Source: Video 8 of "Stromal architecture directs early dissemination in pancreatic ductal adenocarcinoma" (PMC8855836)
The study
The authors image collagen fibres and carcinoma cells in mouse and human pancreatic tissue, and build microtissues in vitro to study how carcinoma cells arranged like a duct behave next to collagen, with or without inhibition of focal adhesion kinase (FAK).

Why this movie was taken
It is the control-condition movie, paired with another of a FAK inhibitor-treated microtissue. A microfluidic Matrigel droplet was coated with primary carcinoma cells from a KPCT mouse (Kras G12D, p53 R172H, Pdx-1-Cre, with the tdTomato reporter), cultured in a microwell for several days, then embedded in a collagen matrix. Red is tdTomato in the carcinoma cells, seen by multiphoton excitation. Collagen fibres are seen without a label by second harmonic generation; the legend calls them cyan, but they look white to grey in this file. Single panel. The legend gives 10 min intervals over 10 h; the file has 50 frames, so the exact time per frame is unsure. No clock or scale bar is visible.

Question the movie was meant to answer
How do the carcinoma cells of an untreated microtissue behave over several hours in collagen, and what does the nearby collagen look like?

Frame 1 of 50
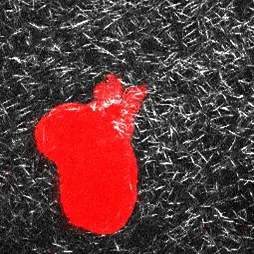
The carcinoma cells here were built into a sheet around a Matrigel core, roughly like a pancreatic duct's epithelium around its lumen, but with fibrillar collagen directly against their outer side. Saturated tdTomato fills the whole outline, so neither the core nor cell borders can be seen. Carrying mutant Kras and p53, these cells are primed to invade. In other systems, such cells grip collagen through integrins, FAK signals from those adhesions and regulates their turnover, and actomyosin pulls the fibres; cells with inactive FAK fail to contract the matrix and invade less (PMC5311912). Pulled fibres can bundle and align, giving cells tracks along which to leave. With FAK active, the movie tests whether the cells exit the microtissue and whether nearby collagen is reorganised.

The microtissue has already begun to break its smooth outline. Most of its surface is rounded and cohesive, with a few fibres lying along the edge, but at one end two tdTomato-positive projections reach into the matrix, one blunt with a small tip, the other tapered. Bright collagen is concentrated around their bases, so the cells there have probably gathered and compacted it, although fibres lying above or below the cells could look similar. Farther away, fibres are short and mostly randomly oriented, with no clear radial tracks yet. Whether each projection is one cell or several remains open.

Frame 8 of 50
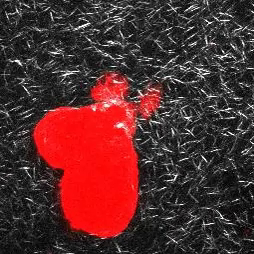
The tapered projection is now leaving the microtissue: its leading part moved outward while its base stretched and thinned, and by this frame a tdTomato-positive body, one cell or a small cluster, sits beyond a narrow gap. A thin link, or one outside the imaged depth, may remain. This looks like invasion by front-end traction on collagen with the rear contracting and cell-cell contacts yielding; FAK-dependent adhesion turnover probably helps the rear let go, though this movie alone cannot show that. Once nearly free, the body loses its taper and becomes more oval, as expected when tension along a stretched neck drops. The blunt projection draws in its small tip and rounds up, but stays attached.

The carcinoma cells are probably also pulling on matrix well beyond their own reach: fibres around the microtissue draw in toward it, shrinking the surrounding collagen by about 1.5% in area. At the departing strand's base, loose fibres have condensed into a tighter clump, supporting local compaction. The leaver enters fibres that still lack clear radial alignment. Meanwhile the cleft between the main body's two lobes deepens, so the cohesive tissue is also changing shape, probably through contractility or cell rearrangement.

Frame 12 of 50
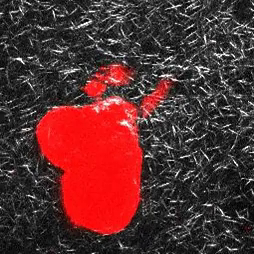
The blunt projection now breaks away too, so escape is not limited to one strand. It spreads sideways along the microtissue, then pinches into a compact rounded body and a larger, ragged one farther out, while its broad attachment narrows to at most a faint link beneath the rounded body. This suggests several cells leaving together and loosening their mutual contacts, though cell borders remain unresolved.

The first leaver has elongated again, so its oval shape was a passing phase. Its front advances while its rear barely moves, making a spindle, as in mesenchymal migration: the front protrudes and grips before the rear releases. Its tip meets bright fibres running largely across its path, so it is probably pulling on or squeezing through them rather than following a ready-made track.

The collagen draws in faster during this break-away, about 2.5% in area over these four intervals against 1.5% over the previous seven, so escape coincides with stronger pulling on the matrix, though force is not reported directly. The compacted collagen stays capping the microtissue as the cells depart, so they leave remodelled matrix behind. The cleft between the main lobes has stopped deepening.

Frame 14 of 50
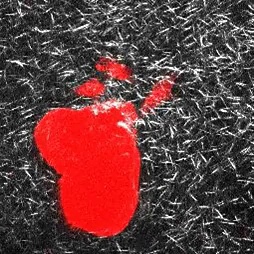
The two bodies from the blunt projection now separate from each other, so what left as a joined group becomes individually migrating units. The outer body moves farther into the collagen and elongates, with a forked end that could be protrusions probing between fibres or a rear not yet drawn in. The inner one, compact before, stretches roughly along the microtissue's surface and then becomes a wedge. Its faint link to the main tissue is harder to see, though contact out of the imaged depth remains possible. Their long axes differ, so they are probably each pulling on local fibres rather than sharing one track.

The first leaver advances only modestly. Its middle and front widen while its rear tapers and a faint tip extends among the bright fibres ahead. Cell contents are probably being pushed forward as the rear contracts, with dense fibres slowing passage.

The microtissue's outline hardly changes, and its compacted collagen cap persists. Fibres are visible in the gap behind the leavers, but show no consistent radial alignment.

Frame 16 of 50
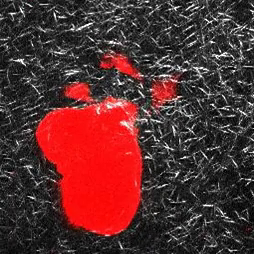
The three escaped bodies now move independently, each at a different step of the migration cycle. The first leaver, a spindle before, shortens into a compact, dimmer body: its rear draws in while its faint front tip barely advances, so adhesions at the back are probably releasing after the front has gripped. Part of it may also have left the imaged plane.

The outer body extends a narrow process toward the first leaver and shifts slightly that way while its forked end draws in, so for now the fork is probably its rear. The inner body slides along the microtissue rather than away from it, trailing a pointed tail toward the main tissue, probably a lingering adhesion. It leaves a fibre-poor space, as if it had pushed fibres aside or degraded them, though steeply tilted fibres would also look dark.

A small tdTomato-positive bulge rises through the collagen cap, perhaps the next protrusion. Fibres still show no shared radial track.

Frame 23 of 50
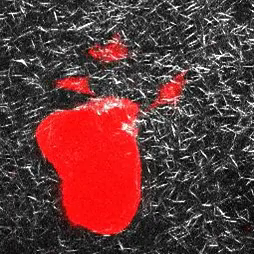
The escaped cells keep invading, but unevenly, and the outer body goes farthest by reversing its polarity. It withdraws the narrow process pointing toward the first leaver, pushes a new one outward, then draws up what had been its leading end and broadens, so the forked side, its rear until now, becomes the advancing one. Midway, its lobes curl around a patch of collagen, probably straddling fibres before one route wins.

The first leaver hardly advances. It stretches back into a spindle, with a long process reaching toward the microtissue, so opposing ends probably pull on the matrix without a clear winner. The inner body points its narrow front along the microtissue and edges outward, and the fibre-poor gap behind it widens.

The bulge beneath the collagen cap broadens without becoming a strand. The cleft between the main lobes smooths out, so that shape change was reversible, probably through cell rearrangement or relaxed contractility. Fibres still form no shared radial track.

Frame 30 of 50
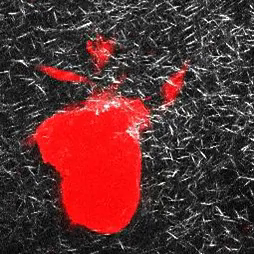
The microtissue starts a second round of invasion, so the first escapes did not exhaust its invasive cells. The bulge beneath the collagen cap finally pushes through as a dim wedge with faint tips among the fibres. Beside it, the shoulder extends a point toward the first leaver, then blunts and spreads around the neighbouring collagen clump. Last, a small protrusion appears on the opposite flank, where no compacted cap is evident. The earlier remodelled region is thus the main exit site, but probably not a requirement for protrusion.

The matrix is being gathered again as this happens: surrounding fibres draw in by about 2% in area after a near pause, and the clump's dense area grows by about half as it moves outward with the shoulder. Renewed pulling by the protruding cells is the likely cause.

The inner body makes the cleanest advance: its tail pulls clear of the cap as it slims into a spindle and moves outward, probably releasing its rear adhesions. The outer body gains no ground. It stretches sideways, curls a lobe around a gap, then contracts and points a process back toward the microtissue, so its polarity remains unstable. The first leaver withdraws its long rear process but stays near the same fibres. No shared radial track appears.

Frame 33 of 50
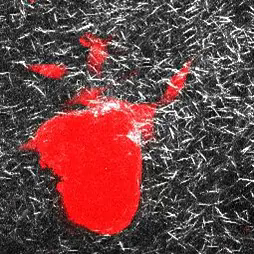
The second invasion round is turning from bulging into detachment. The wedge beyond the collagen cap brightens and tilts along the microtissue, tapering toward the inner body's side as a dark cleft opens beneath it. The cells there are probably loosening contact with the main tissue, though they remain joined at the cap. The shoulder also extends a point almost to the first leaver's lengthening rear, so the two may touch. On the opposite flank the protrusion sharpens and the edge below becomes ragged, strengthening the case that cells can protrude without a compacted cap.

The inner body shows the contraction half of its cycle: its long rear is drawn in much farther than its front advances, and it thickens, as expected if rear adhesions release under actomyosin tension. The outer body's curled lobe closes into a ring around a small gap, which narrows while the main mass extends toward the microtissue.

Fibres look brighter everywhere, and the clump gains nothing relative to distant collagen, so this is not new local compaction.

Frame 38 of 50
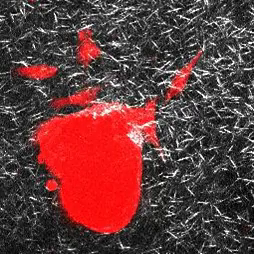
The second round now produces a nearly free invader: the wedge beyond the cap draws out into a spindle lying along the microtissue as the cleft beneath it lengthens. At most a narrow contact remains at the cap, so cell-cell adhesion is probably yielding as its leading end pulls. The opposite flank fails to sustain its invasion: its pointed protrusion dims and withdraws, while the ragged edge pinches off a small, smooth sphere. With no spindle shape or visible processes, this looks more like a bleb, cell fragment or extruded dying cell than a migrating one.

The shoulder does not visibly rejoin the first leaver, which slims and advances. It instead sends a second process past the collagen clump, ending among bright fibres it may be pulling. The inner body moves outward as its front extends and its rear follows. The outer body retracts its microtissue-facing end, rounds up, then extends outward, another polarity reversal. Fibres still show no shared radial track.

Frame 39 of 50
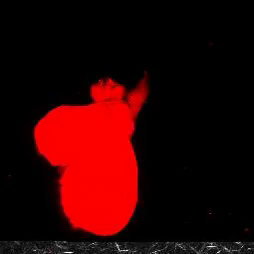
The microtissue has not reabsorbed its invaders: this frame does not continue the sequence biologically, so no new cell behaviour should be read from it. All three escaped bodies, the nearly free spindle and the small sphere vanish together, while the main tissue again has a deep cleft, one blunt projection and one tapered projection. It is the tissue as it stood at frame 4: the outline matches that frame almost exactly, and so do the few collagen fibres still shown, which fit no other early frame as well. The real image for this moment is therefore missing, and a different depth is not needed to explain it.

The collagen has not dissolved either. Second harmonic signal is missing from most of the field yet intact in a strip at one edge, with a sharp cutoff typical of a display or acquisition fault. The compacted cap therefore cannot be assessed here, and the return of the cleft does not contradict its earlier smoothing. Without fibres overlaid, the tapered projection looks dimmer than the saturated main body, so it is probably thinner than the tissue it came from. The invasion picture still rests on the frames up to 38.

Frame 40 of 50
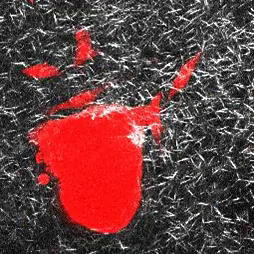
The microtissue is back in its late, invaded state, so the carcinoma cells never returned to it. The three escaped bodies, the spindle beyond the cap, the two-pronged shoulder and the small sphere all reappear, while the deep cleft is gone. With second harmonic signal restored, the collagen cap and clump are also intact, which strongly supports reading frame 39 as an out-of-sequence image. Differences from that frame are not one interval of behaviour.

The spindle is separated from most of the tissue by a fibre-poor cleft, but its faint, tapered ends could still touch the tissue outside this plane. The shoulder keeps one process aimed at the first leaver's rear and another beyond the collagen clump, whose radiating strands suggest sustained pulling by the adjoining cells. On the opposite flank, the sphere remains round, with another rounded bump nearby, favouring blebbing or shedding over migration. Fibres follow the cap locally, but still form no shared radial track.

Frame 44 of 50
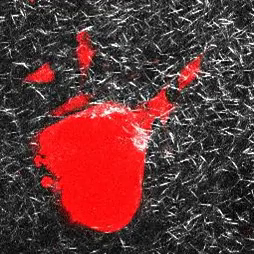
The carcinoma cells are now mostly contracting and redirecting, with the shoulder making the clearest progress. It gathers tdTomato-bright mass outward while its prong beyond the collagen clump draws in, so the route toward the first leaver is winning. The first leaver pulls in its rear while its front barely advances, and the space it vacates is a small fibre-poor hole. The shoulder's tip reaches this hole's edge, so an escaping cell may open room for a follower by pushing fibres aside or degrading them. The clump's strands now fan more toward the shoulder, probably under local tension, because collagen farther away has almost stopped drawing in and the imaged plane of fibres stays the same.

The spindle beyond the cap withdraws its long, matrix-facing tip and thickens, so its detachment pauses. The inner body contracts, then extends a new outward point, while the outer body sends another process back toward the microtissue. On the opposite flank, the sphere now appears to touch the ragged edge, so it may never have been fully shed.

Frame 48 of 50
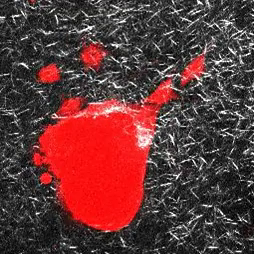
The shoulder's outgoing cells are now becoming a new invader, following the first leaver's route. The losing prong is withdrawn first, and the tdTomato-positive mass gathers into a wedge as its attachment narrows to a thin, dim seam. It then elongates toward the first leaver's rear, partly filling the fibre-poor hole. Front traction is probably straining the cell-cell contacts behind it, and the tissue at its base is drawn out toward it. Following a path already opened would need less matrix displacement, but fibres still form no shared radial track and a gap still separates the two bodies.

The other escaped cells pause: the outer body retracts processes at both ends and rounds, the inner body loses its outward point, and the spindle beyond the cap shortens. Adhesion release with cortical contraction probably explains this. Their softer edges may mean that they tilt partly out of plane, but the fibres around them stay the same, so the focus itself has not shifted. A bright strand along the cap's end may be fibres once gripped by the spindle. The flank sphere again shows a gap, weakening my suggestion that it was never shed.

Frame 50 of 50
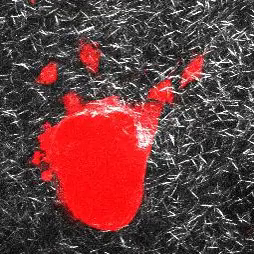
The shoulder's new invader ends the movie almost free. It pulls in its tapered rear and compacts while its front holds position, and a dark seam now crosses most of its attachment. This fits rear contraction with yielding cell-cell contacts, although a link outside the plane could remain. It has not caught the first leaver, which hardly moves.

The spindle beyond the cap goes the other way: it swings from lying along the microtissue to pointing outward on a broad base, closing the cleft, so it either stayed joined out of plane or has rejoined the tissue. The strand at the cap's end fades as it turns, perhaps as fibres are released. Beside it, a low tdTomato-positive bulge swells through the cap's crest, so another exit may be starting from the same compacted collagen. The outer and inner bodies repolarise from rounded to pointed. The flank grows more bumps, and its sphere turns irregular, so it may be living and still tethered.

Untreated cells thus invade repeatedly but reversibly from a compacted collagen cap, without a shared radial track. In the paired FAK-inhibited microtissue no cell body leaves and the collagen does not draw in, which fits a need for FAK in both steps, although that is one microtissue each.

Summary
The carcinoma cells form a cohesive microtissue, built as a duct-like sheet around Matrigel, that sheds invaders into the surrounding collagen and draws that collagen in. They probably grip and pull fibres through adhesions, using actomyosin, then release their rears, though no marker here shows adhesions or force. Times take the legend's 10 min per frame, which the paired movie's 60 frames in 10 h support.

At the start, two projections already emerge through dense collagen at one end. The tapered one nearly detaches by frame 8 (about 1.2 h). The blunt one breaks away by frame 12 (1.8 h) and becomes two separate bodies by frame 14. These three bodies then elongate, contract and sometimes reverse, so net progress is modest, roughly one body length each.

A second round begins by frame 30 (4.8 h). The wedge beyond the cap becomes a spindle but ends on a broad base, while the shoulder yields a nearly free invader by frame 50 (8.2 h) and a new bulge swells through the cap. Meanwhile the main body's cleft deepens, then smooths out. Frame 39 repeats the tissue of frame 4 and is excluded.

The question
The movie answers it for one microtissue. It clearly shows untreated cells repeatedly protruding, detaching and migrating into collagen while most of the microtissue stays cohesive (frames 1, 8, 12, 14, 40, 50). The surrounding collagen draws in toward the microtissue throughout, by very roughly 9% in area when successive intervals are added. The dense clump at the main exit site was already present at the start, but its brightness relative to distant collagen rises about 1.7-fold and its dense area more than threefold (frames 1 to 46), so compaction continues during filming. Pulling by cells is the likely cause; fibres above or below the cells could add some brightness. Fibres align locally along the cap, without a shared radial track.

In the paired FAK-inhibited microtissue no cell body detaches and the collagen shows no contraction over nearly 10 h. This fits work in which fibroblasts with inactive FAK could not contract collagen and invaded less (PMC5311912), but one microtissue per condition cannot exclude differences in starting shape or cell health. Cell numbers per body and behaviour outside this plane remain unresolved.

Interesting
1. The collagen draws in fastest as the first cells break away (frames 8–13) and again as the second round emerges (frames 22–32), and nearly stalls between and afterwards. Detachment happens only at the end where collagen is densest. Pulling may drive exit, or both may reflect a more contractile or mesenchymal group of cells. The timing is fairly clear, its cause is not. Image with a myosin inhibitor and E-cadherin and vimentin markers, and place preformed dense collagen at a chosen site.

2. The shoulder's new invader follows the first leaver, partly filling the fibre-poor hole it vacated (frames 44–50). The leaver may open space for followers. I am moderately confident of the shared route, less so of a causal link. Laser-ablate the leader, or inhibit matrix metalloproteinases, and image collagen in three dimensions.

3. The flank makes a failed protrusion, then rounded bumps and a sphere that persists and turns irregular (frames 33–50). This could be blebbing, amoeboid exit or dying cells; I have low confidence in any one. A membrane reporter, nuclear label and live caspase sensor would distinguish them.

